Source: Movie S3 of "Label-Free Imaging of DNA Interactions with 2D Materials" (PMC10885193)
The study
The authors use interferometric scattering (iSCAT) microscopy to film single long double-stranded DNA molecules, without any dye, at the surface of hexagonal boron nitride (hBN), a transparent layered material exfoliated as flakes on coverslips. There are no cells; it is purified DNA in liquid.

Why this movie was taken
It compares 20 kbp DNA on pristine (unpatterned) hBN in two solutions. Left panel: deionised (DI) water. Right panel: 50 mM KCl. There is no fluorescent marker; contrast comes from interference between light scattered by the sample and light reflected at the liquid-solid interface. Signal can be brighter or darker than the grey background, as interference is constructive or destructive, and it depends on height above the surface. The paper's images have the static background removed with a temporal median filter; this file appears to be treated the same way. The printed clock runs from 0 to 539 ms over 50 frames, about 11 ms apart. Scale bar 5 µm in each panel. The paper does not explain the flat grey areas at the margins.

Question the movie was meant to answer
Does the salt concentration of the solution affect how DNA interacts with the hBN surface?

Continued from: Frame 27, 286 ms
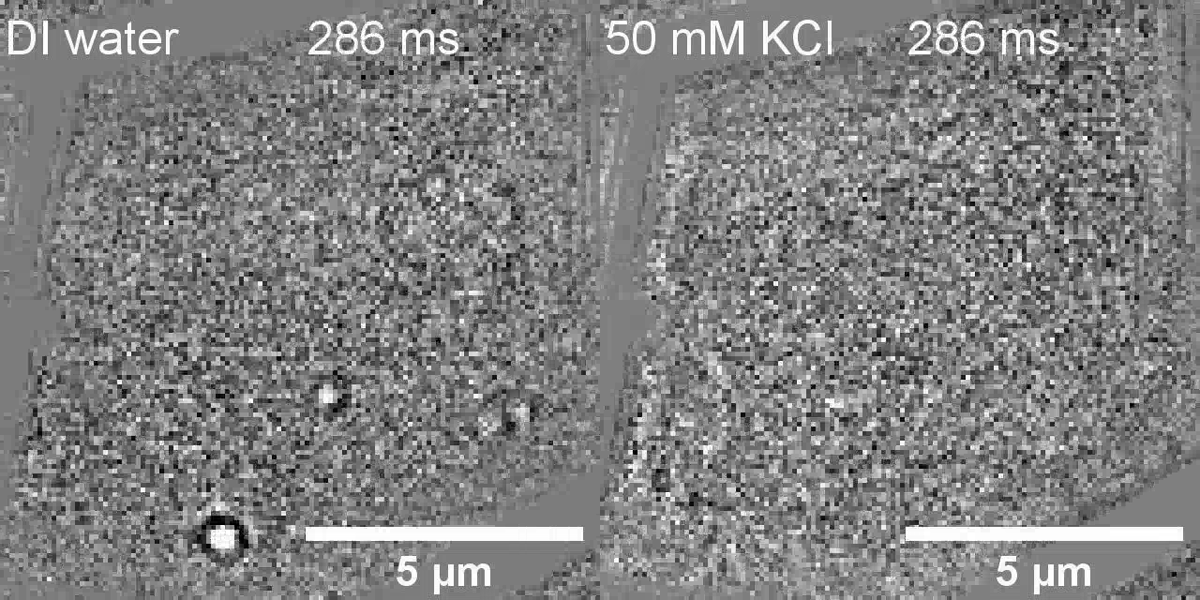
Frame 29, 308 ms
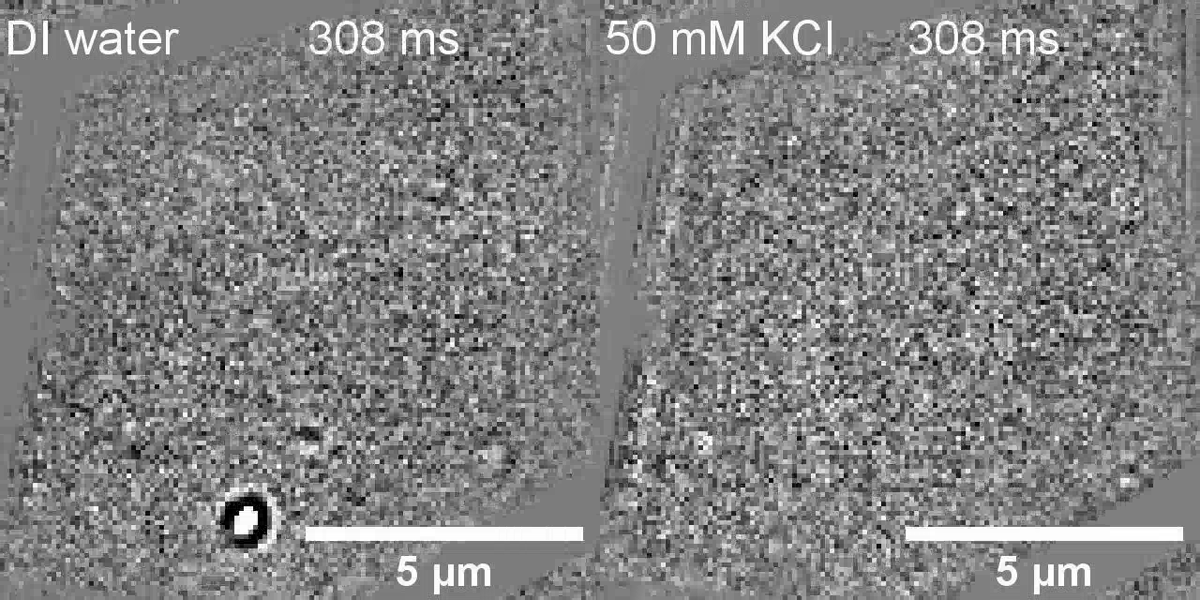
In DI water, the scatterer at the lower margin stays mobile, moving about 0.55 µm inward in 22 ms, somewhat far for a free coil. At 297 ms it splits into two bright lobes about 0.5 µm apart, then at 308 ms re-forms one slightly elongated core with a strong dark ring. The lobes lie near its start and end positions, so one exposure may have blended both. A coil stretched between two heights fits too.

The inner scatterer vanishes at 297 ms. A weak dark-bright pair at 308 ms lies about 0.8 µm away. The one near the lower right margin is a dark spot at 297 ms, little displaced, and then gives way to a faint patch about 0.5 µm off. If these are the same objects, they outpaced free coils. Local flow is possible, though the strongest scatterer moved differently; newcomers are equally plausible.

In KCl, a small bright spot at the lower right margin holds its place from 297 to 308 ms, probably the earlier one recurring. Anchored DNA or an edge defect both remain possible.

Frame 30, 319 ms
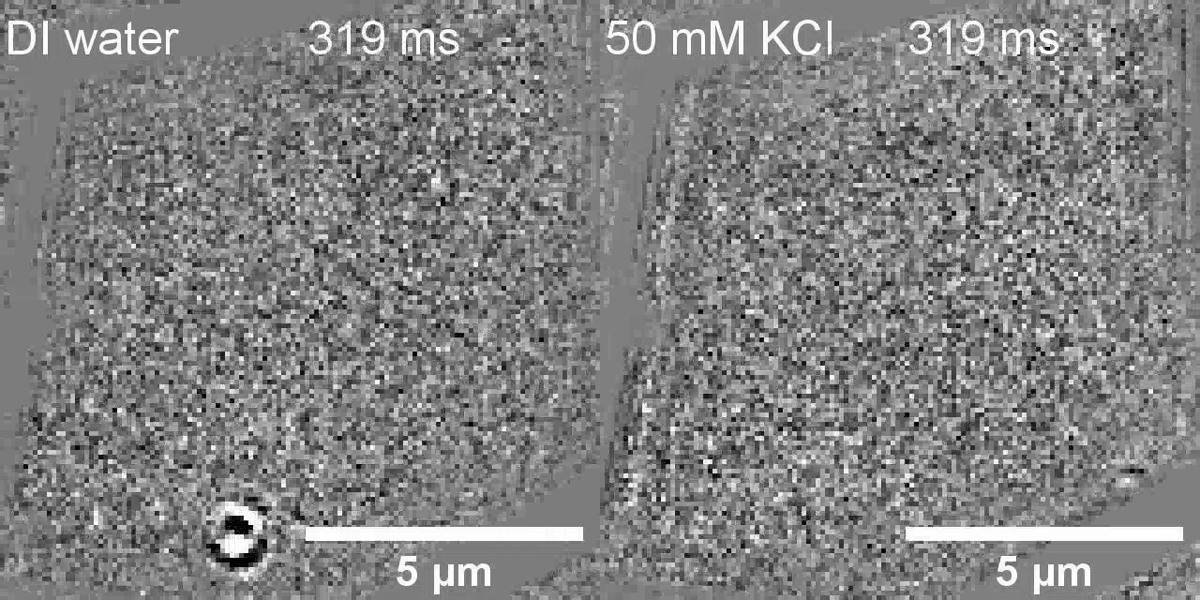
In DI water, the scatterer at the lower margin remains mobile and is not pinned. Its single bright core and dark ring give way to a dark core beside a bright lobe, framed by broken fringes. The dark core lies within about 0.2 µm of the old bright one, so this part has probably changed height by around 100 nm, enough to reverse the interference. The adjoining bright lobe could be another part of a coil at a different height, although one compact particle out of focus and moving during the exposure might look similar. The whole pattern shifts about 0.35 µm back toward the margin, somewhat more than typical free-coil diffusion, and this reversal again favours random motion over steady flow. The two weaker candidates sink into speckle, so their tracks stay unconfirmed.

In KCl, the lower right spot keeps its place within about 0.1 µm and has a dark streak beside it along the flake margin. That form suits a poorly subtracted edge. However, the spot's strength has not followed the other edge lines, and nothing like it shows at the same place on the flake in DI water, so anchored DNA is not excluded.

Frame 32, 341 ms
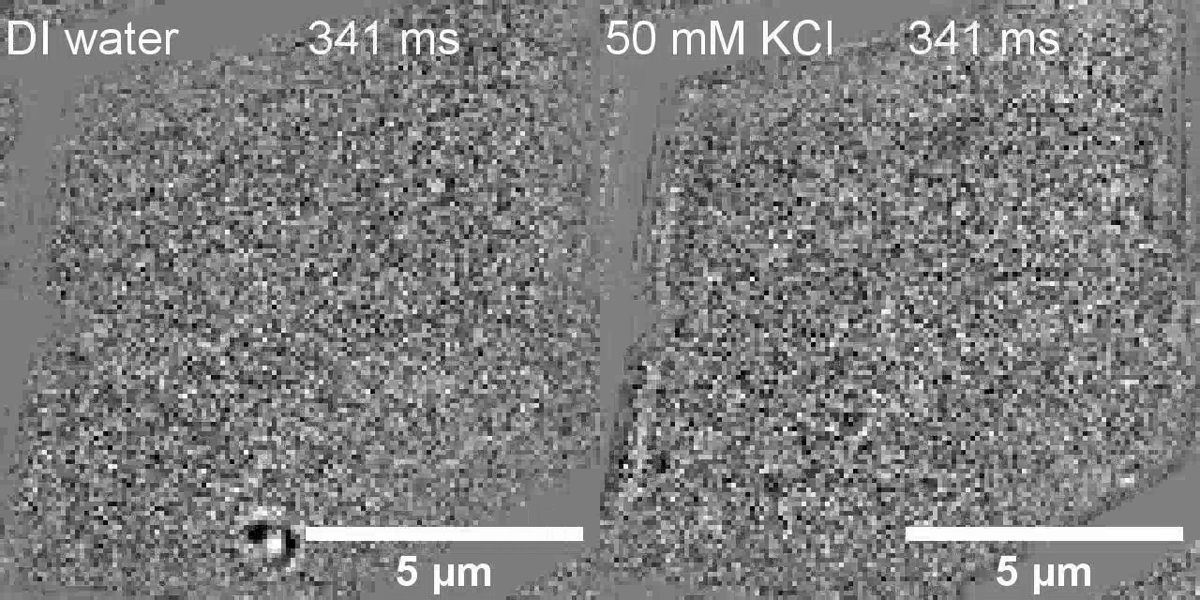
In DI water, the scatterer at the lower margin keeps wandering over the hBN, now mainly sideways along the flake. It moves about 0.45 µm by 330 ms, long for a free coil, then only 0.1–0.2 µm by 341 ms. Such uneven steps suit random motion better than steady flow, and one short pause does not show pinning. At 330 ms a dark core sits beside a bright lobe within a pale ring. By 341 ms a bright core lies within about 0.15 µm of that dark one, flanked by dark patches, so another height change probably reversed the interference. The outer pattern also weakens, perhaps as the object rises or its segments spread.

Higher on the same flake, a weak bright site has kept its place and sign since the start, varying no more than speckle. It is therefore a steady background residue, such as a surface defect or immobile particle, and not DNA moving or flickering. It differs from the upper KCl candidate, which reversed its contrast.

In KCl, the lower right spot keeps its strength and place while its dark streak weakens, so it may be a held molecule or an edge feature; DNA binding remains unproven.

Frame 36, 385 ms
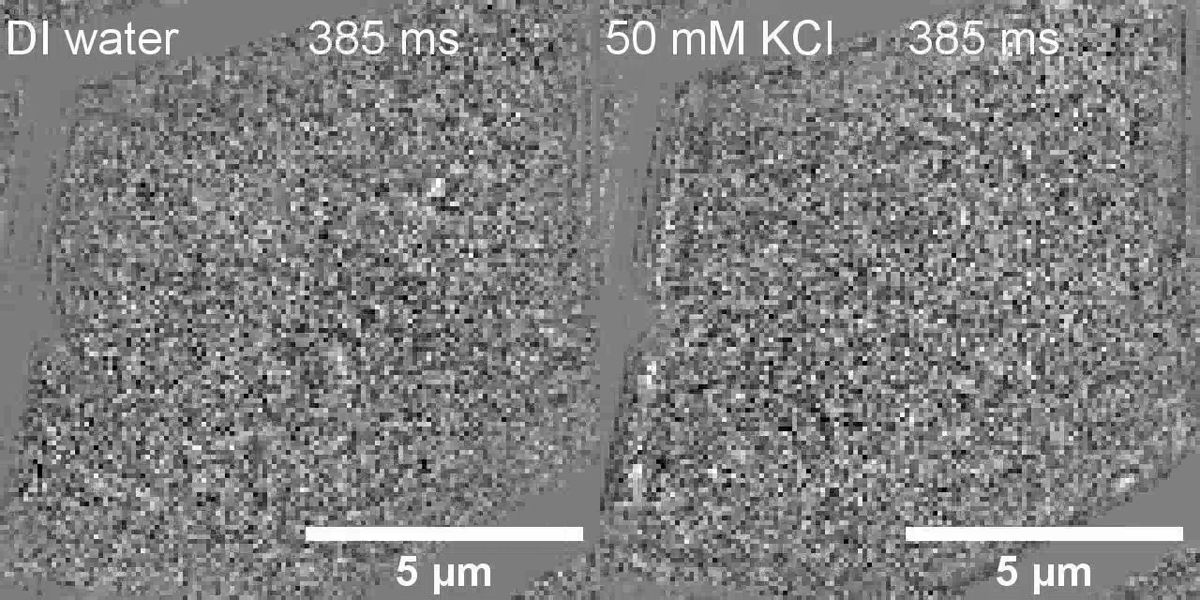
In DI water, the scatterer at the lower margin fades from view after about 200 ms of nearly continuous strong signal, without becoming pinned. At 352 ms its bright and dark lobes swap almost in place, as a height change of around 100 nm could cause, and at 363 ms it drops into speckle. A weak dark-bright pair at 374 ms, about 0.7 µm farther inward, may be the same coil returning. It is gone by 385 ms, when a faint elongated patch well inward may be another scatterer beginning to show. A stay that long is more than a chance pass seems to need, so weak attraction that still allows sliding is a reasonable guess.

Higher on that flake, the steady bright site is unchanged in place and sign, and somewhat stronger at 374–385 ms.

In KCl, the upper candidate returns at 363–374 ms as a bright spot and is fading by 385 ms. The lower right spot keeps its place while varying modestly in strength. Coming and going at one fixed place is seen in KCl at the upper site and not at the steady DI site, which favours a tethered, flexible object; the strong, wandering scatterers are seen only in DI water.

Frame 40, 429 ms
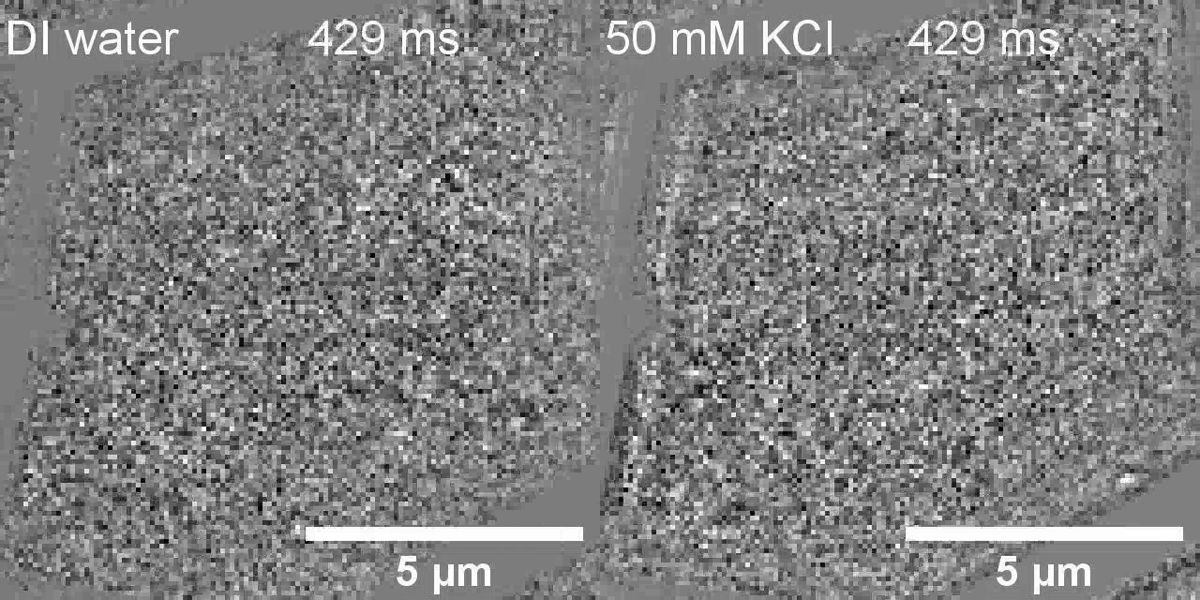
In DI water, a probable DNA coil makes another brief approach to the hBN without being pinned. At 396 ms a strong elongated bright core with dark arcs, under a micrometre across, appears well inward on the flake. It lies within about 0.15 µm of the faint patch at 385 ms, so a small height change could have brought the same coil into strong interference. By 407 ms only a weak pale patch remains, about 0.6 µm toward the lower margin. If it is the same object, that step is long for a free coil. A pale-dark pair nearby at 418 ms fades into speckle by 429 ms, from departure or only a change of height. A weak dark patch near the lower right margin at 418–429 ms may be a second visitor.

Higher on that flake, the steady bright site stays in place, weaker at 429 ms by no more than speckle would cause, consistent with a defect or immobile particle.

In KCl, only the lower right edge spot persists in place, and no wandering scatterer appears.

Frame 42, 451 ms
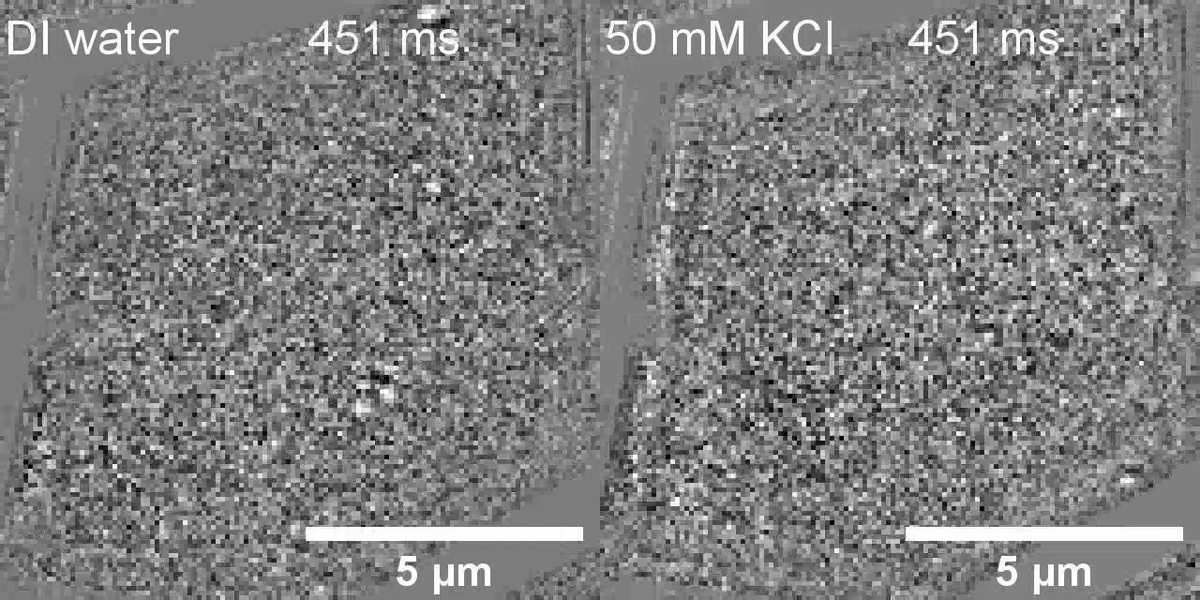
In DI water, a probable DNA coil again comes into strong view near the hBN and loosens its strong signal within one frame, without being pinned. At 440 ms two joined bright lobes, about 0.6 µm apart and edged by dark bands, appear where only speckle was seen at 429 ms. That spread suits a 20 kbp coil, which weak screening in DI water may swell, but motion during exposure or two neighbouring scatterers could also make it. By 451 ms a dark patch sits among three smaller bright ones, displaced about 0.5 µm, as if segments now lie at different heights; the step is long for a free coil. This may be the visitor that faded by 429 ms, since the two lie within a few tenths of a micrometre.

The steady bright site stays in place. A new bright spot at the upper flake margin, present only at 451 ms, may be another arrival.

In KCl, only the edge spot clearly persists, with no strong wandering scatterer.

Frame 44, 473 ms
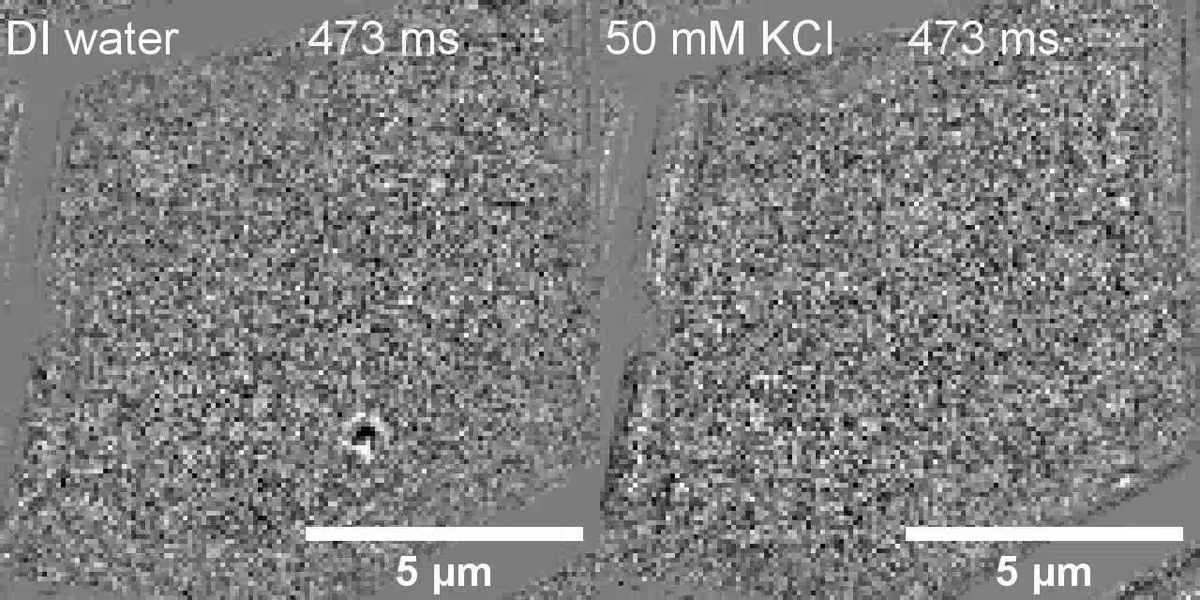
In DI water, the probable DNA coil stays within reach of the hBN for at least 33 ms but is not pinned. The scattered patches of 451 ms reorganise by 462 ms into a dark core beside a bright lobe, with a weaker bright patch toward the lower margin. At 473 ms they give way to one compact, strongly dark core with a bright rim, about 0.6 µm nearer that margin. This probably means its segments now lie at similar heights, so their light adds instead of partly cancelling. The step is long for a free coil, but the new core forms within about 0.25 µm of the weaker patch, so changing interference may exaggerate the movement. One compact dark state does not show adsorption, since earlier ones soon dissolved.

The steady bright site is unchanged, and the possible arrival at the upper margin is gone by 462 ms, so it remains unconfirmed.

In KCl, the edge spot keeps its place. A small bright spot near the right margin at 473 ms belongs to the second candidate site of the first frames, now with its bright and dark sides exchanged since about 440 ms. Its slow change follows the brightening of the flake-edge lines, so slight drift explains it better than bound DNA. No strong scatterer wanders.

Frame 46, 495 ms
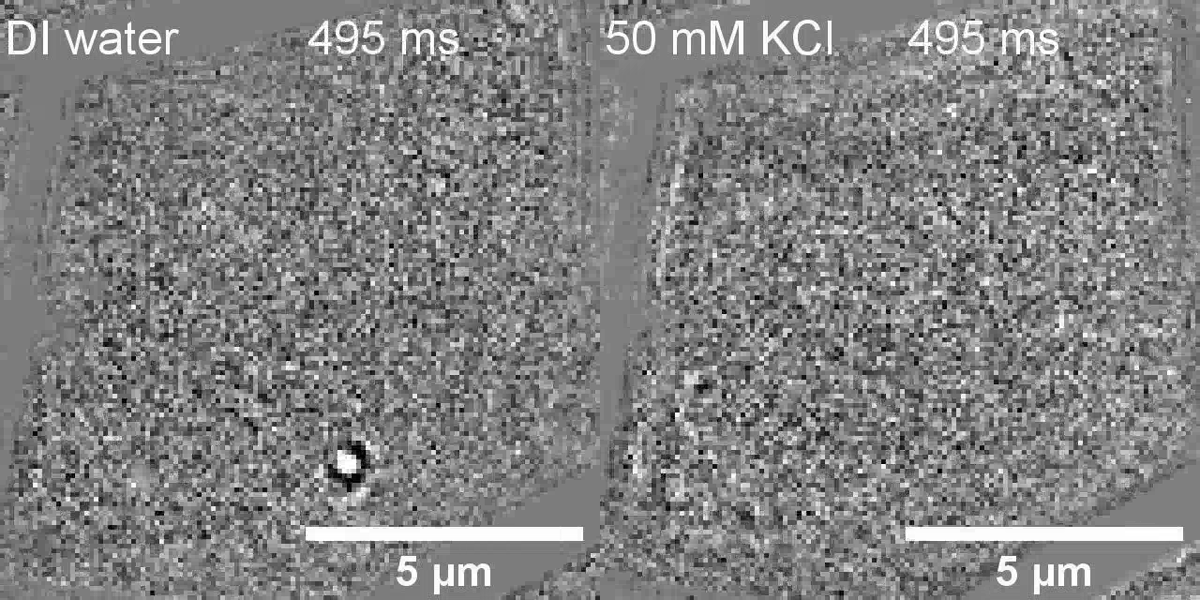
In DI water, the probable DNA coil keeps sliding over the hBN while holding a strong signal for two frames. At 484 ms the compact dark core of 473 ms is replaced by a bright core with a dark ring. It forms about 0.45 µm from that dark core but within 0.2 µm of its bright flank, so a height change of around 100 nm, with most segments again at similar heights, could explain much of the apparent step. By 495 ms the pattern is nearly unchanged yet has moved about 0.35 µm along the lower margin. With the interference this steady, the move is probably real; it shows the coil is not pinned, though it is somewhat long for a free 20 kbp coil. A smaller or compacted object remains possible. Sliding while weakly bound and drifting just above the surface would look alike here.

The steady bright site persists, still suggesting a defect or immobile particle.

In KCl, the lower right edge spot holds at 484 ms and sinks into speckle by 495 ms. A small bright-dark pair shows near the left margin at 495 ms, where edge lines have also brightened, so a margin artefact is likelier than DNA.

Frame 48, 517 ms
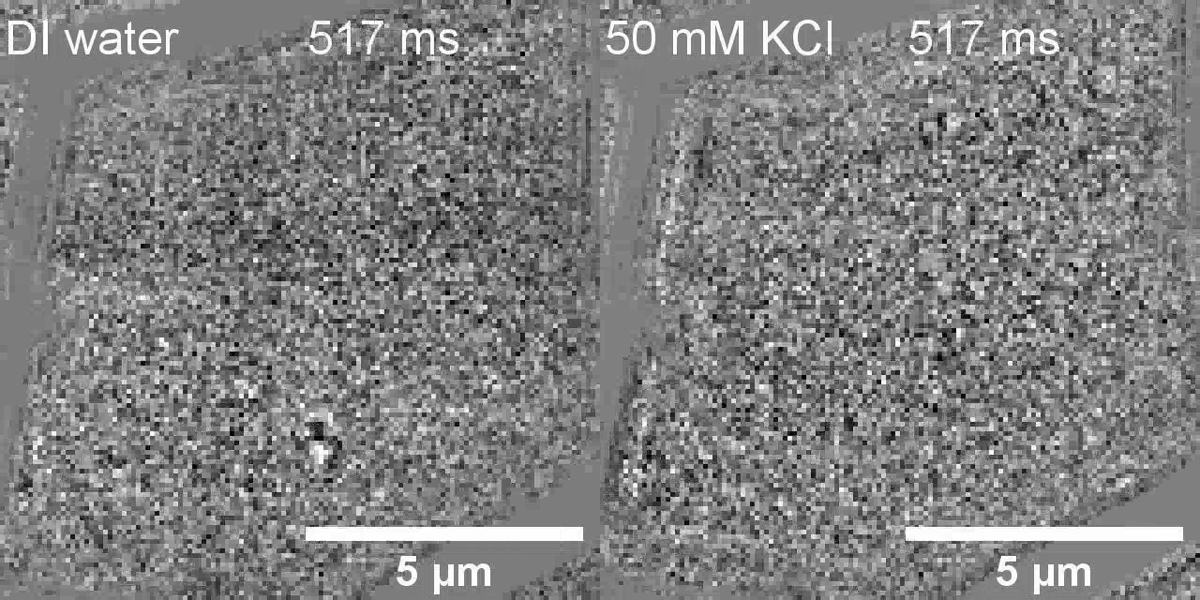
In DI water, the probable DNA coil is still mobile over the hBN, and a second scatterer briefly joins it. The strong one loses its single bright core at 506 ms for two bright lobes about 0.4 µm apart, one within 0.5 µm of the old core. By 517 ms a dark patch adjoins a smaller bright one, shifted inward by roughly 0.5 µm. Segments at different heights would give such opposite signs, although blur during exposure or a compact object changing height could too. Its turn inward, after sliding along the margin, again favours random motion over pinning.

About 1.8 µm farther inward, a compact dark spot appears at 506 ms. Only a weak pale patch lies about 0.7 µm away by 517 ms, so any link is doubtful.

In KCl, the left-margin pair leaves a weak dark remnant nearby at 506 ms, then fades. Since edge lines also fluctuate there, a margin artefact remains likelier than bound DNA. The lower right edge spot is recovering by 517 ms, and a bright spot shows at the upper candidate's site. No strong scatterer wanders.

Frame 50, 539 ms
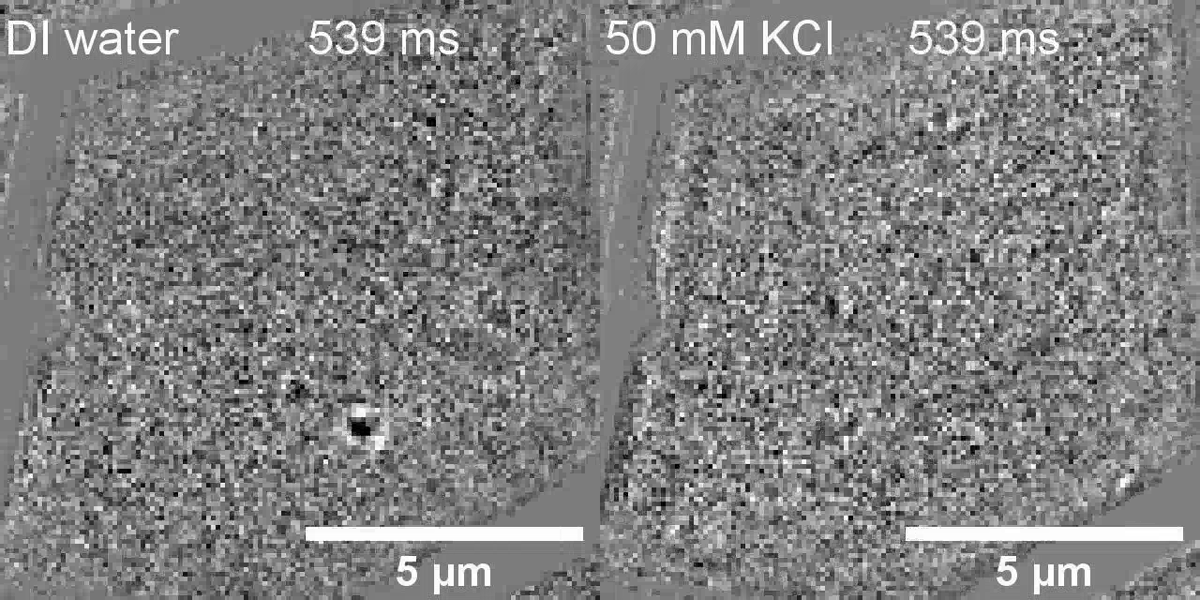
In DI water, two scatterers, probably DNA coils, end the recording still mobile over the hBN. The strong one turns from a dark-bright pair into a bright core at 528 ms and a dark core with a bright rim at 539 ms, as height changes of around 100 nm could cause. It steps about 0.5 µm each time. The weak patch inward becomes a clear bright spot, then a dark one, so it was probably a real scatterer. Both end 0.8–1 µm nearer the right margin, and their spacing shrinks from about 1.7 to 1.4 µm at 528 ms and then holds. Only the last step is closely shared, and before 517 ms they moved differently, so local flow is possible but chance agreement is as likely.

In KCl, the lower right edge spot returns and the upper site shows a small bright-dark pair in its early positions but with opposite order to 209 ms, while no strong scatterer wanders. Overall, DI water shows DNA-like objects that move near the surface without being pinned, whether hovering or weakly bound. Salt-dependent adsorption is compatible with the quiet KCl surface but unproven, because fewer arrivals or subtraction of immobile DNA would look the same.

